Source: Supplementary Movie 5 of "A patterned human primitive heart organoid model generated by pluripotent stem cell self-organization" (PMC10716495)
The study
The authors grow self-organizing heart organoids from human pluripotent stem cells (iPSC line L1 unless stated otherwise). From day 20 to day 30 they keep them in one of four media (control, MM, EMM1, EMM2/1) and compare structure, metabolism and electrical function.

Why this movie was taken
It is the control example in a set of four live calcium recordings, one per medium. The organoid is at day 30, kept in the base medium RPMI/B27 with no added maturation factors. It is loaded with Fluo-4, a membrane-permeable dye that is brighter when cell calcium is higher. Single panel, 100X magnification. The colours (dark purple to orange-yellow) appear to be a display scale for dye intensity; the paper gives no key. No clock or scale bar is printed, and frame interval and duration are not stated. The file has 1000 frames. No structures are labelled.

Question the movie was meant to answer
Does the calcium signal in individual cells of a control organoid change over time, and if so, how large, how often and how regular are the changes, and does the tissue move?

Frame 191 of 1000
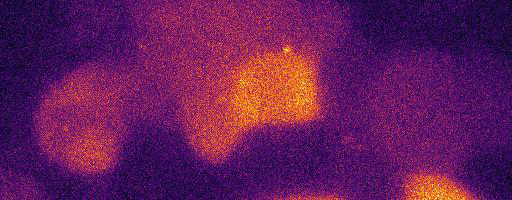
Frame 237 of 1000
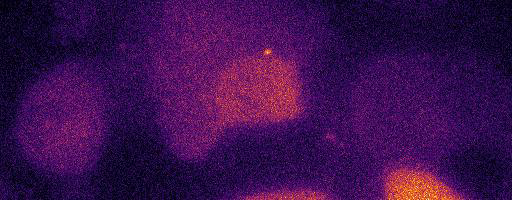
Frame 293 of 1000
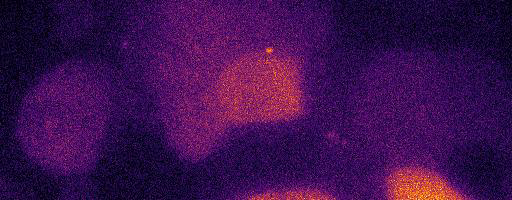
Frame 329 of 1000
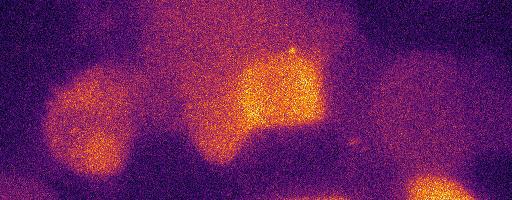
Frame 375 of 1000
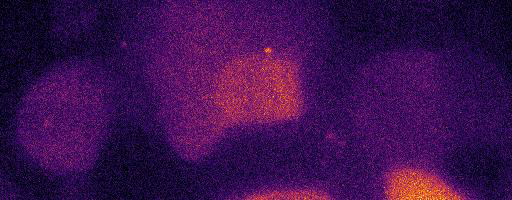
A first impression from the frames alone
One cell in a regularly beating sheet releases calcium on its own late in diastole, without triggering or shifting the shared beat. Seen: the upper pole nearly doubles in signal at 517-521 and again at 577-587, and the lower half brightens at 163-169 and 237-241, while the central cell stays at rest. The events stay within the cell and are not displaced tissue, because the cell hardly moves at these times. They come in the last part of diastole before beats 3, 4, 8 and 9, and are absent or weak before the others. The shared beat still arrives about 70 frames after the previous one. Known: refilled stores and recovered ryanodine receptors can open spontaneously, and calcium extruded by the sodium-calcium exchanger depolarizes the membrane. Inference: electrical load from coupled neighbours may absorb that depolarization (source-sink mismatch), so a leaky cell stays harmless. The average interval hides this instability. A nodal-like calcium clock is less likely, because the events skip most cycles and do not advance the beat.

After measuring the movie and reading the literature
Local calcium flashes between beats of heart organoids
Between the shared beats of lab-grown human heart tissue, small parts of some cells briefly brighten with calcium on their own, and in the two recordings where this is clear we could not detect any change in when the next beat came.

Heart muscle cells release stored calcium when an action potential arrives and should be quiet between beats. Some cells in this control organoid are not. The cause is untested: there is no voltage, drug or uncoupling experiment.

The first reader's events are real. In 4 of 13 cycles part of the left cell brightens before the beat: the upper pole from about 48 to 83 display units at 519 and 579, the lower half from about 59 to 83-93 at 167 and 241. They stand 10-16 noise SD above baseline while the central cell rests. They begin near a point and expand over 20-60 ms, without the paired dimming that movement gives. Two corrections follow. Four other spots show smaller events, one of them in 6 of 13 cycles, so it is not one cell. And the two territories could be cytoplasm and nucleus, or two overlapping cells.

Among the companion movies, one of three repeats it clearly. In the MM organoid two sites fire in 14 of 15 cycles each, at unrelated times. EMM1 is unclear: its detections do not exceed the negative control. EMM2/1 shows nothing convincing in 10 cycles, although injected events of 15 units were found 38 of 40 times. With one organoid per medium, this is not a medium effect.

Does a release move the beat? In MM, interval length does not follow event time (slope 0.006 +/- 0.039, 15 cycles; about 1 expected if the release set the beat). In the control, intervals with and without a large event average 69.91 and 69.99 frames (4 and 9), though the one with both territories active is the shortest, 69.55. A constant small shift in MM cannot be tested, as almost every cycle has an event. At MM site A a beat-timing calcium clock is unlikely; nodal releases track cycle length. For the control four late events cannot decide.

Best explanation: spontaneous diastolic store release in immature cells, about 75%. Evidence against it is that the expected smaller beat after a recent release is weak: p 0.03, then 0.10 after correction, and absent at the second site. That neighbours absorb the depolarization is standard theory, not shown here. Release too small to depolarize even its own cell fits equally well, and dye or light stress may contribute.

The paper reports regular transients, amplitude and frequency. Fig. 5, Supplementary Fig. 28, Methods and the passages read do not mention these events. Nearest known is spontaneous release in mouse slices, with sparks in hiPSC cardiomyocytes. New is only the organoid setting and a small timing test. Next: count events in the authors' 12 organoids per medium, then add a ryanodine-receptor blocker and voltage dye.

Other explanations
1. Nodal-type calcium clock that times the beat: about 8%. For: 4 of 4 large control events are late, and the tissue beats spontaneously. Against: MM slope near 0; site A latency SD 12.8 frames against interval SD 1.3. Not tested for a pacemaker outside the field, nor with enough events in control.
2. Separate overlapping or out-of-focus cell for at least one territory: about 25% (compatible with the main reading). For: upper pole and lower half fire separately; the lower half decays slowly in every beat, so it may be a nucleus or another cell. MM site A also lies at one end of a cell and may be its own cell. Against: point-like start and spread. This is the reader's own refuting condition and it remains open.
3. Motion or focus change: under 3% for the large events; not excluded for the small control spots and EMM1.
4. Noise, scaling or duplicate frames: under 2% for the large events.
5. Dye or light stress as a contributing cause: about 25%, untested.
6. IP3-receptor release: about 15%, untested.

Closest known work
NEAREST OPENED: PMC8269190 (passages): spontaneous release between paced beats of single cells in mouse ventricular slices, wild type included, under noradrenaline. Same: diastolic release in coupled tissue. Differs: mouse, paced, stimulated; reports neighbours synchronizing.
- PMC3567046 (passages): spontaneous, repetitive same-site sparks in hiPSC-CMs with Fluo-4. Differs: 2.3 um sparks that do not propagate; no organoid, no beat-timing test.
- PMC6062622 (passages): rat trabeculae, isoproterenol plus caffeine; asynchronous diastolic waves that later synchronize.
- PMC13351706 (passages): model; waves in few cells usually benign through source-sink mismatch, so the proposed explanation is in print.
- PMC5612473 (passages): nodal releases whose period is coupled to cycle length, unlike MM site A.
- PMC10607246 (passages): RyR2-mutant hiPSC-CMs, more sparks. PMC13466060 (passages): cites local releases in hiPSC-CMs.
- Abstract only: PMC3656860, PMC5059139.
LEFT AS NEW: the setting (human organoid, no stimulant drug or pacing described) and a small timing test. Ten title-and-abstract searches found no organoid report; that is weak evidence of absence.

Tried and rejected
- Automatic counts, one-signed positive against negative: control 43/50, MM 67/40, EMM1 16/39, EMM2/1 2/5. Only MM exceeds its negative control, because decay and motion also pass; totals and phase histograms are not used.
- Event size against interval: control rho -0.22, p 0.47; MM 0.50, p 0.06, larger events in longer intervals, the opposite of advancing the beat; not significant.
- MM latency against interval, first event per cycle: site A rho -0.39, p 0.17; site B 0.16, p 0.59.
- Store depletion: weak, see best explanation.
- Late diastole as a rule: fails in MM.
- Early EMM1 beat at 286 (interval 37): no local precursor seen; a suspected frame splice not supported by the decay trace. Unresolved.
- Pacing as the reason for control regularity: none described in Methods; not otherwise testable.
- Wave speed in micrometres: no scale bar.
- Not run: masked registration of the left cell, motion check of the small control spots and EMM1 events.

